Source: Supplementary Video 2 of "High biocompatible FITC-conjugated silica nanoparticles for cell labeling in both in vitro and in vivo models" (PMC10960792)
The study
The authors make silica nanoparticles, about 107 nm across, that carry the green dye FITC and have carboxyl groups on their surface (FITC-SiO2-COOH), and test them as labels for living cells in culture and in live medaka fish (Oryzias latipes) larvae.

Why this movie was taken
It belongs to the fish experiments, which compare larvae of two ages, 7 and 11 days post-fertilization (dpf). This one is a wild-type 11 dpf larva, an age at which larvae still have yolk but begin to take in external food. It was kept for 4 h in rearing medium with 200 µg/ml nanoparticles, was not fed, and was imaged immediately afterwards. Single panel, fluorescence only: green is the FITC channel, which reports the nanoparticles; the movie has no separate marker for tissues and no unexposed control beside it. No clock, scale bar or labels are visible in the frames seen; frame interval and scale are not stated.

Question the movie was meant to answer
Where is green signal seen in the larva after the exposure, and does anything in it move or change during the recording?

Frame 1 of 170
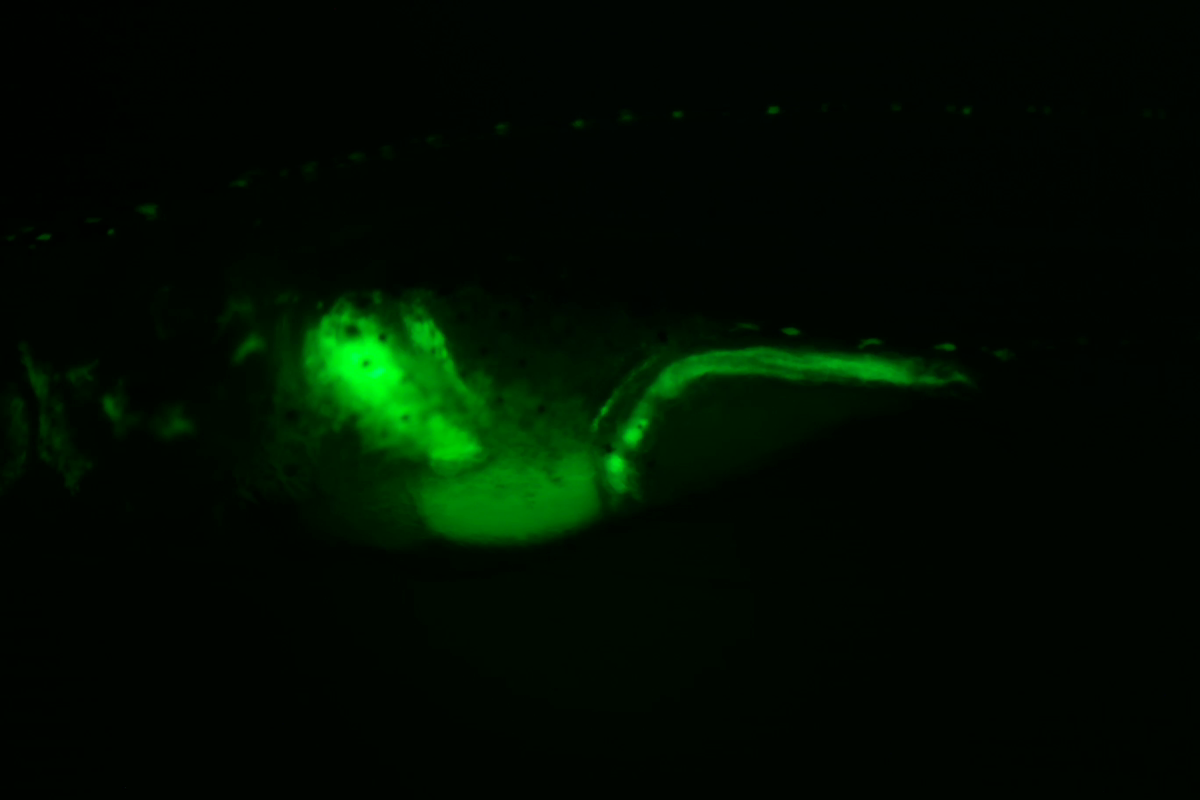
The animal is a medaka larva switching from yolk to outside food. Swallowed water and particles pass the gill-bearing pharynx into a gut that lacks a true stomach (medaka are among the stomachless fishes, PMC10991444); in fish larvae generally, smooth muscle driven by enteric neurons mixes the contents and pushes them to the vent. This unfed larva could take in suspended nanoparticles while drinking, so the recording tests where FITC signal ends up and whether the gut, or a beating heart, moves it.

Signal is now strongest in the front of the abdomen, probably particles gathered in the anterior intestine, with a second narrow, folded band just behind it. Melanophores over the body cavity probably make the dark dots there. The smooth, even ventral body is most likely remaining yolk, perhaps with its oil droplet, and may autofluoresce. Weaker patches in the head fit the gill and pharyngeal region. The bright strand behind the yolk is most likely the hindgut: it is a tube inside the body outline, above a dim wedge of ventral tissue, that bends tailward under the trunk's ventral spots and frays only where the vent should be. The spots along the back and belly midlines resemble pigment cells, probably autofluorescent, as medaka leucophores can be (PMC7593555).

Without an unexposed control, FITC and autofluorescence cannot be separated, and nothing here shows particles crossing the gut wall. One frame cannot yet reveal motion.

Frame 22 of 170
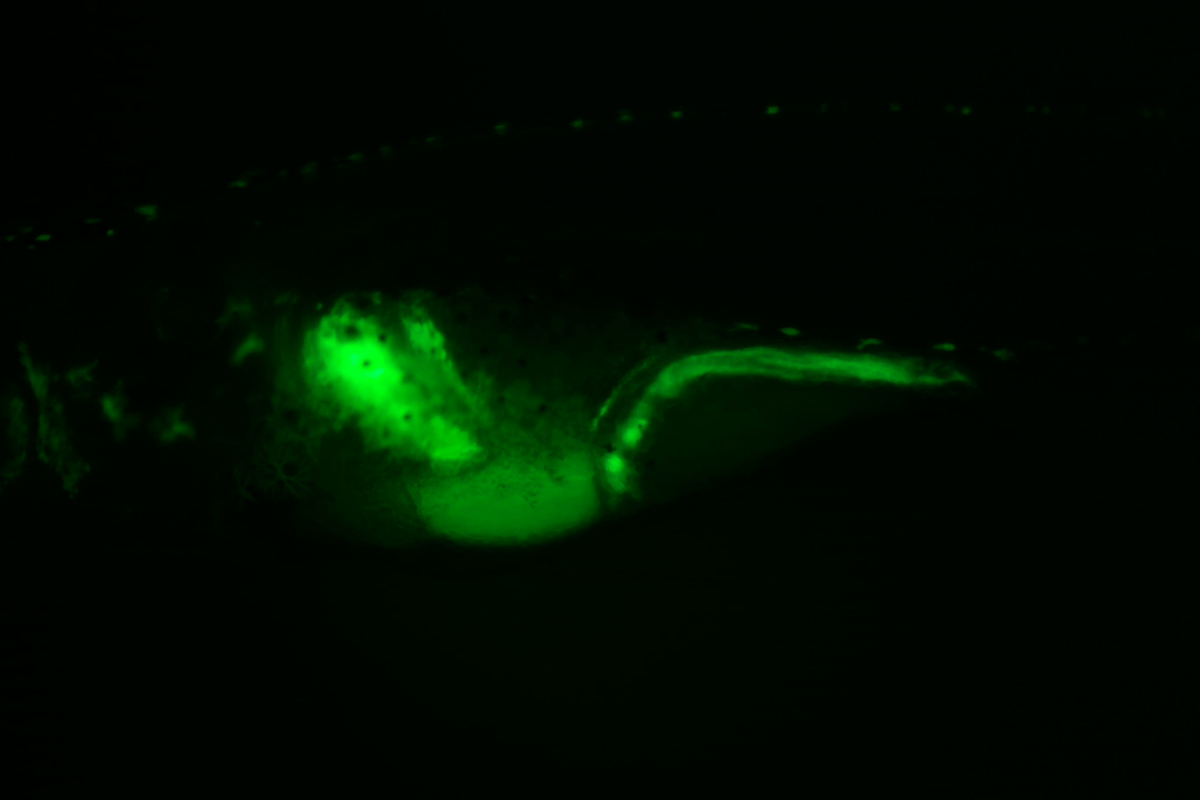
The gut contents do not travel over this interval: the bright anterior mass, the folded band and the hindgut keep their positions in the body, and no constriction passes along them. The throat moves instead. In the first four frames the throat patch is displaced toward the back and blurred, and the anterior mass, the front of the yolk and a branched cell ahead of it, probably a melanophore, are blurred with it. All of them settle by about frame 8 and then stay clear to frame 22. Tissue drawn along with the throat suggests one breathing or swallowing stroke just ending, followed by a pause.

During that pause a second, much smaller motion is visible. The branched cell and the front of the yolk jitter together by almost every frame, although the throat makes no further stroke. In medaka larvae the heart lies ventrally between gills and yolk, so its beat could drive this flicker; quick, shallow breathing is also possible. The frames are too sparse to read its true rhythm.

The trunk gains no signal, and the slight dimming of the hindgut comes without a change of outline.

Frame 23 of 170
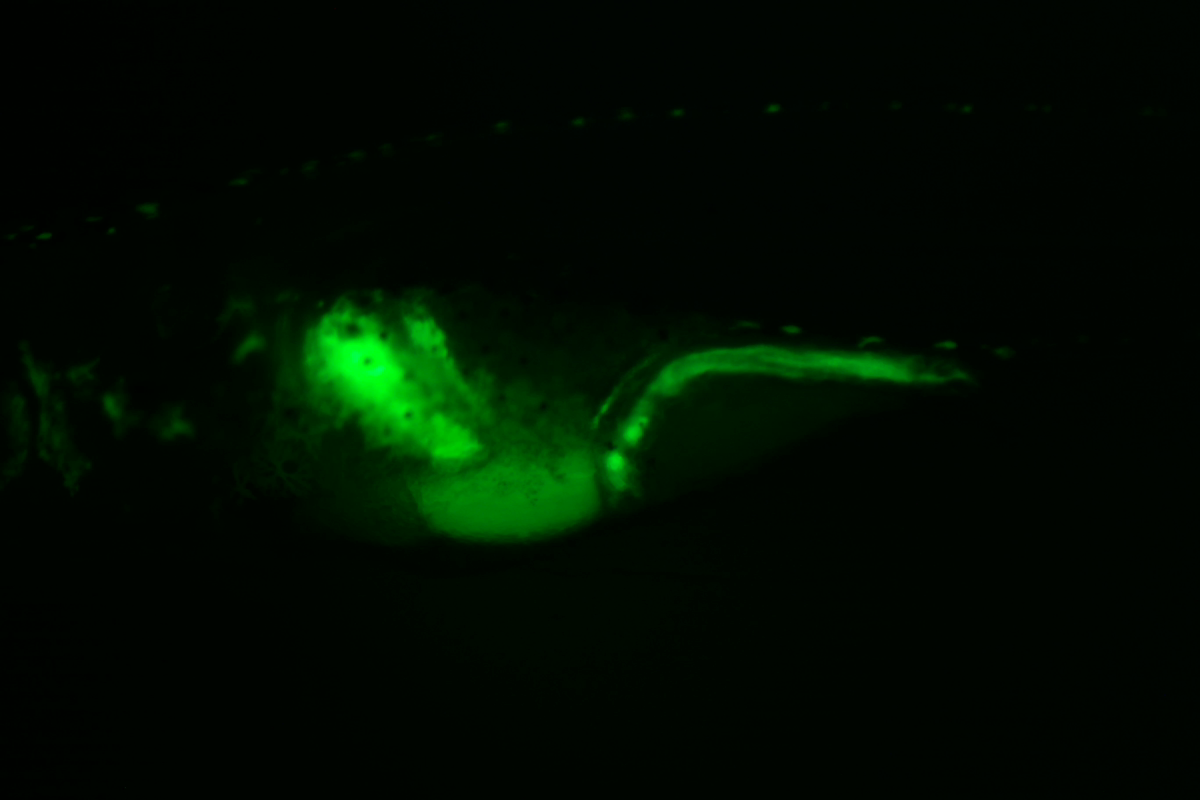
The whole larva shifts between these two frames, so this is not gut movement. The spots along the back, the anterior mass, the yolk, the gill patches and the hindgut all move together toward the back and slightly toward the tail, by nearly the same amount, less than a tenth of the hindgut's width. A body twitch or a slip in the mount would do this; a heart or gut contraction would move only its neighbours.

The throat patch and the tissues around the anterior gut also soften at the same moment. A throat stroke may be starting with the jerk, but motion blur from the shift, which also softens the back spots, could account for it in this one frame. Nothing is transported along the gut: the bright anterior mass, the folded band and the hindgut keep their spacing, and signal has not visibly spread beyond the gut region.

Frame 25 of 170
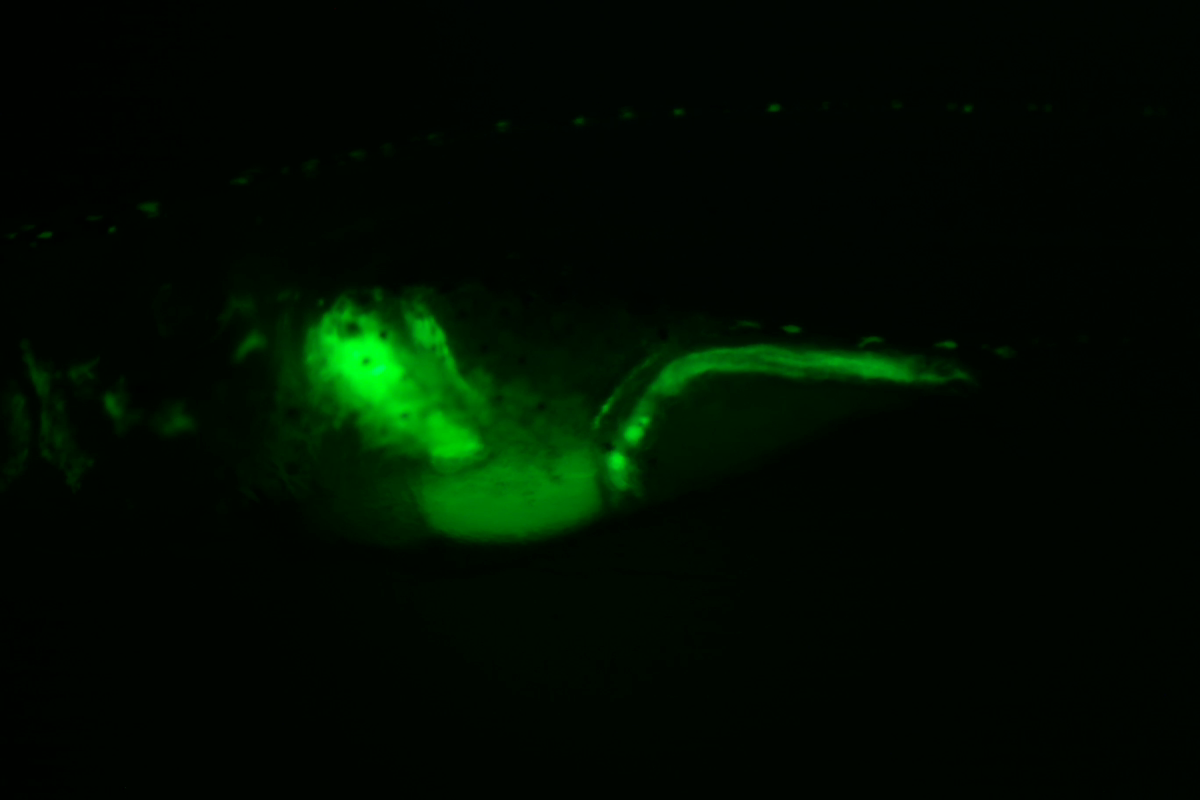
The throat is now in mid-stroke and pulls the front of the abdomen with it. The throat patch has moved farthest, toward the back and the head relative to the trunk, and has lost its streaks. The gill region and anterior mass follow by about a quarter as much. The dark dot over the middle of the mass, probably a melanophore, slips slightly toward the head, more than the dot over the brightest part, so the tissue is being deformed as well as carried. The branched cell ahead of the yolk and the fine texture of the yolk surface and the folded band blur at the same time, probably because the tissue tilts out of focus.

The trunk itself still drifts slightly tailward after its jerk, so some of the apparent movement is whole-body. What remains is centred on the throat, which fits a breathing or swallowing stroke better than a heartbeat or a gut contraction; the dots may lie on the body-cavity lining, so their shift need not report gut muscle.

No signal moves toward the vent, and the hindgut keeps its outline.

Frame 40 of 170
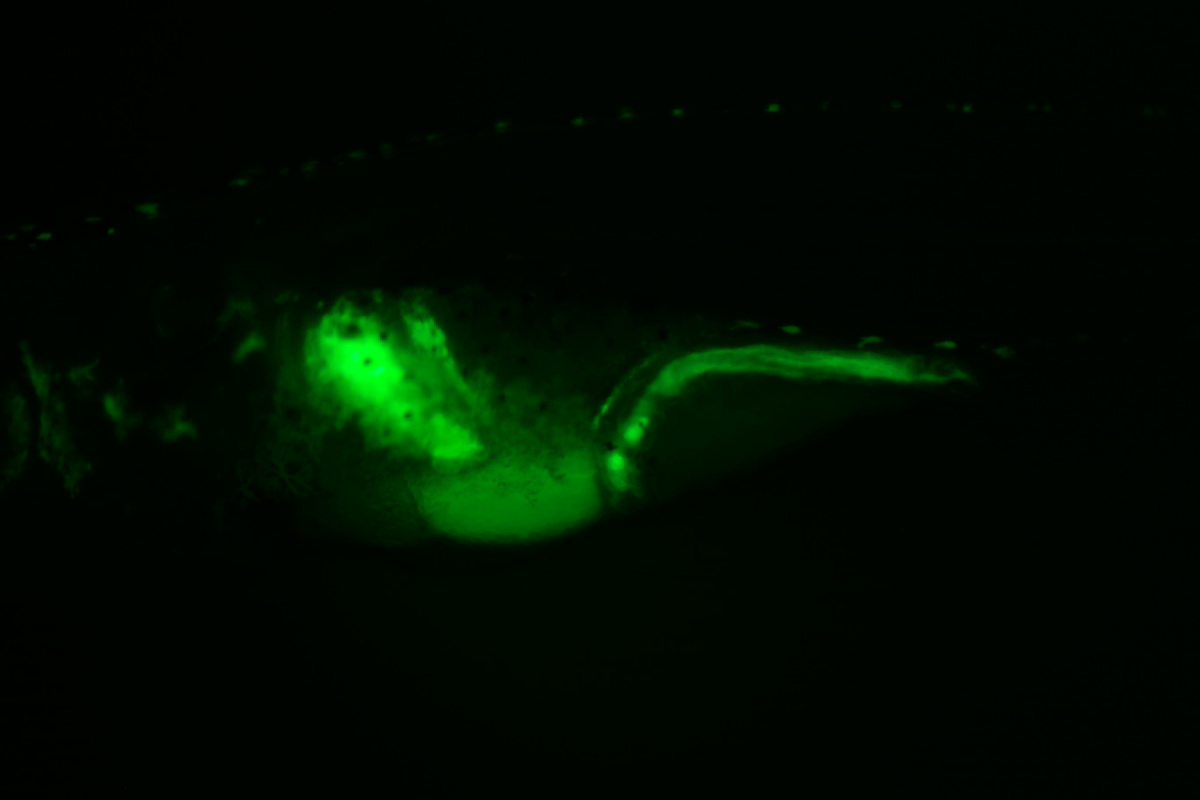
The throat strokes recur while the gut contents stay put. The stroke under way at frame 25 ends by about frame 28, the tissue rests, and a second stroke runs around frames 35 to 37 before everything settles again by frame 40. In each stroke the throat patch is displaced three to four times as far as the anterior mass, the gill region lifts slightly, and the hindgut hardly responds. The throat streaks, the branched cell, the yolk surface and the folded band all blur together and sharpen together, so one movement tips the whole front of the abdomen in and out of focus.

Because the throat moves farthest and the gill region moves with it, breathing or swallowing strokes are now the likeliest driver. A heartbeat is a weaker explanation, since these strokes were absent for some twenty frames earlier while the smaller flicker at the yolk continued. The true rate cannot be read without a frame interval.

The bright mass gains no ground toward the vent, and the hindgut keeps its shape. Gut propulsion is not evident here, and signal does not visibly spread into the trunk.

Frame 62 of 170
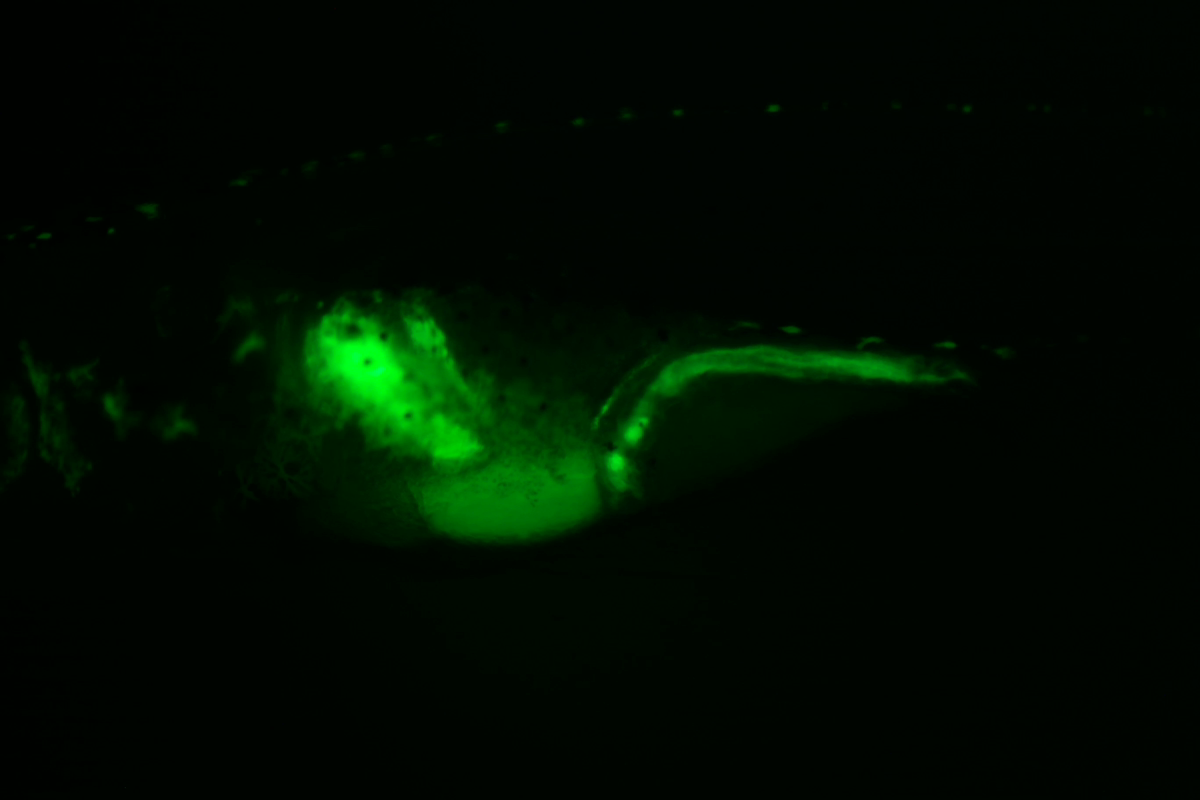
The gut keeps holding its contents in place while the throat goes on stroking. Two more strokes fall in this interval, around frames 43 to 46 and 54 to 55; each pulls the anterior mass slightly and blurs it together with the branched cell and the folded band, and each is followed by full recovery, with no net displacement. By frame 62 the front of the abdomen is at rest and clear. The strokes come roughly every ten frames, as expected for a repeated breathing or swallowing movement; neither mouth nor gill cover is in view to confirm it.

The bright core, the folded band and the hindgut keep their shapes, with no constriction travelling along them. The gut is therefore probably quiet here, or its contractions are too infrequent to have shown yet. The contents may also be held in mucus, or some signal may be attached to the gut lining, but this view cannot separate lumen from wall. The hindgut has dimmed smoothly by about a tenth without changing outline, which fits bleaching of a fluorophore better than emptying. The trunk shows no new signal.

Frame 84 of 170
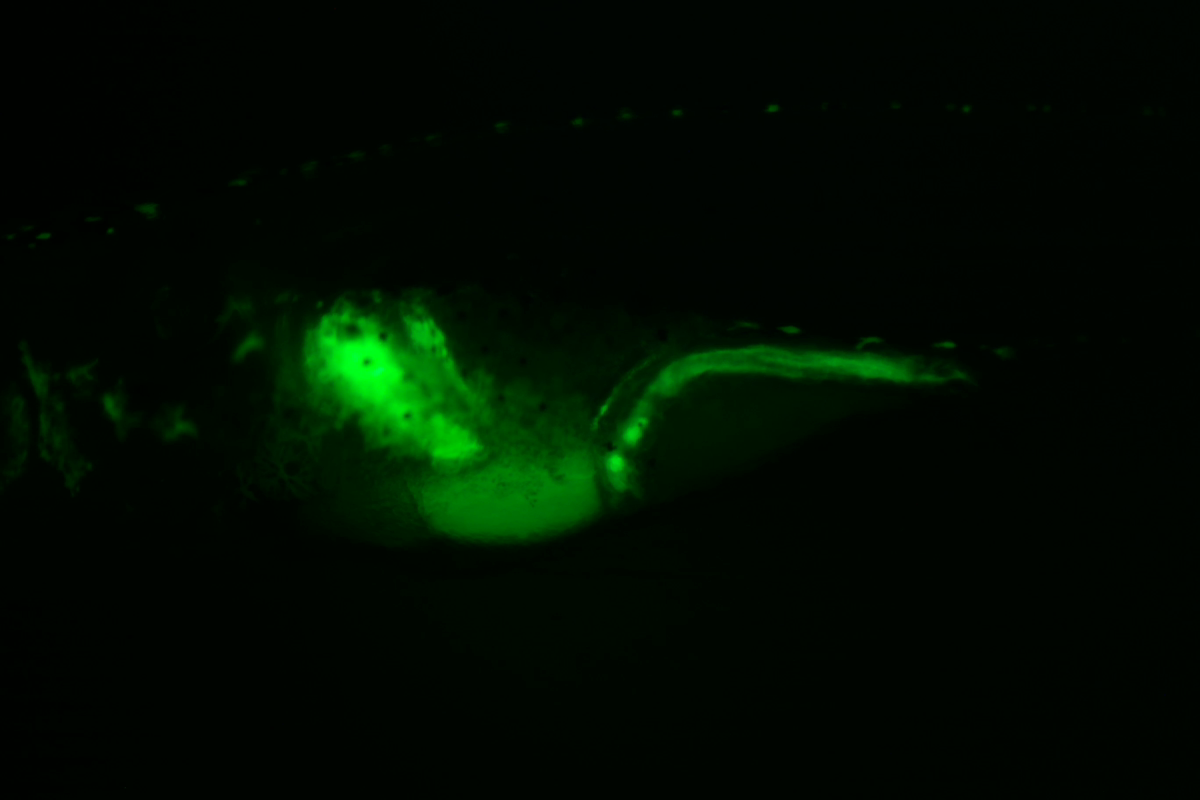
The hindgut contracts for the first time in the recording. From about frame 69 the tube narrows at its bend behind the yolk, by roughly an eighth at its tightest near frame 75. Signal on the head side of the bend shifts slightly headward, while signal on the tail side is pushed toward the vent. A weak narrowing and a ripple of brighter contents then run tailward, reaching about a third of the way from the bend to the vent by frame 81, and the bend is widening again by frame 84. A local squeeze that parts the contents and sends a wave along the tube is what circular muscle would produce; in zebrafish larvae such waves travel both ways from their origin, and weaker caudal waves occur even in an empty gut (PMC8821699). That this signal can be displaced suggests that at least part of it lies in the lumen, though a moving wall could contribute.

Throat strokes continue independently, at frames 64 to 68 and 76 to 79, slipping the dark dot over the middle of the anterior mass slightly toward the head and letting it return. The anterior mass itself shows no such squeeze. The wave fades before the vent and nothing is visibly expelled. The trunk gains no signal.

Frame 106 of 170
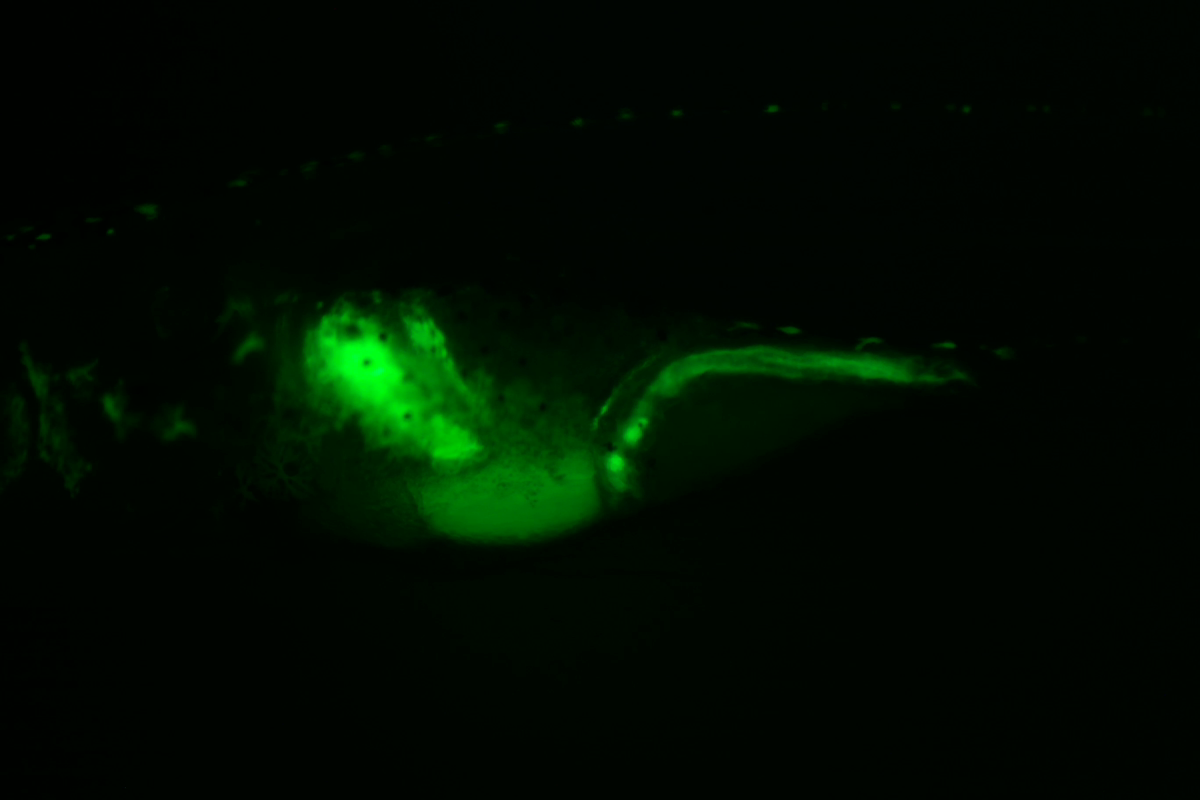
The hindgut relaxes after its contraction. The bend behind the yolk widens almost to its former calibre by about frame 95, and the contents displaced on either side return close to where they were. The wave has therefore stirred the contents more than it has carried them, and no second wave follows in this interval.

The front of the abdomen keeps its own rhythm. Throat strokes around frames 87 to 88 and 98 to 100 tip the anterior mass, slip the dark dot over its middle slightly toward the head, and let both spring back. These strokes came at the same pace before, during and after the hindgut wave, so the two movements have separate drivers, probably throat muscle for one and gut muscle for the other.

Signal is fading slowly and unevenly. The hindgut has lost about a sixth of its brightness since the start, the yolk about a tenth and the anterior mass only a few per cent, all without a change of outline; bleaching at different rates is the simplest reading. The trunk shows no new signal, though uptake slower than this movie would go unnoticed.

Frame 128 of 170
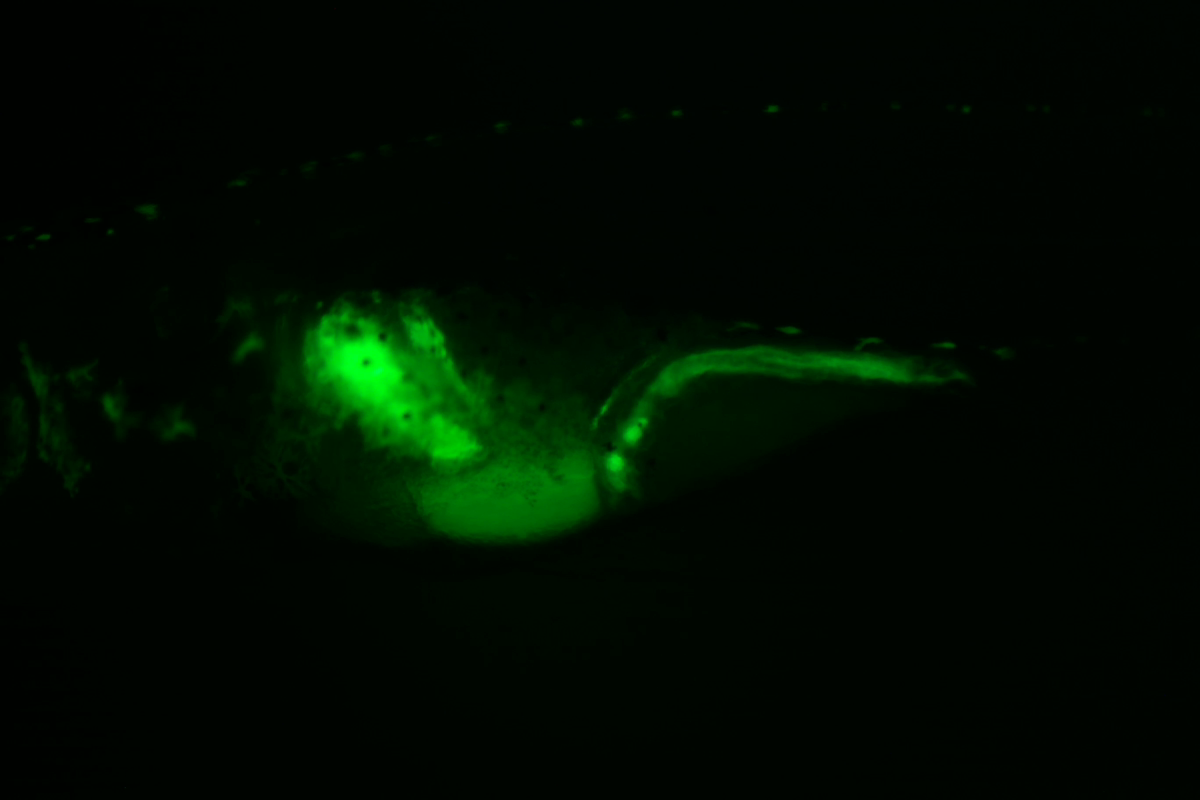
The hindgut is quiet again, and the front of the abdomen only repeats its reversible strokes. One long stroke, around frames 108 to 112, and a short one, around 122 to 123, blur the throat streaks and the branched cell and shift the anterior mass slightly; both recover, and by frame 128 the tissue is at rest and clear. The variable length of the strokes is easier to explain by throat muscle than by a heart. Between them, the small, fast flicker at the front of the yolk carries on, so a second pump, possibly the heart, still seems to be working there.

No new constriction appears at the bend or along the hindgut, so contractions there are occasional rather than continuous in this unfed larva. If the hindgut does hold swallowed particles, earlier waves must have carried them there before recording began; the one wave seen so far stirred its contents but moved them little. Autofluorescent hindgut material would remove that inference. The trunk still gains no visible signal.

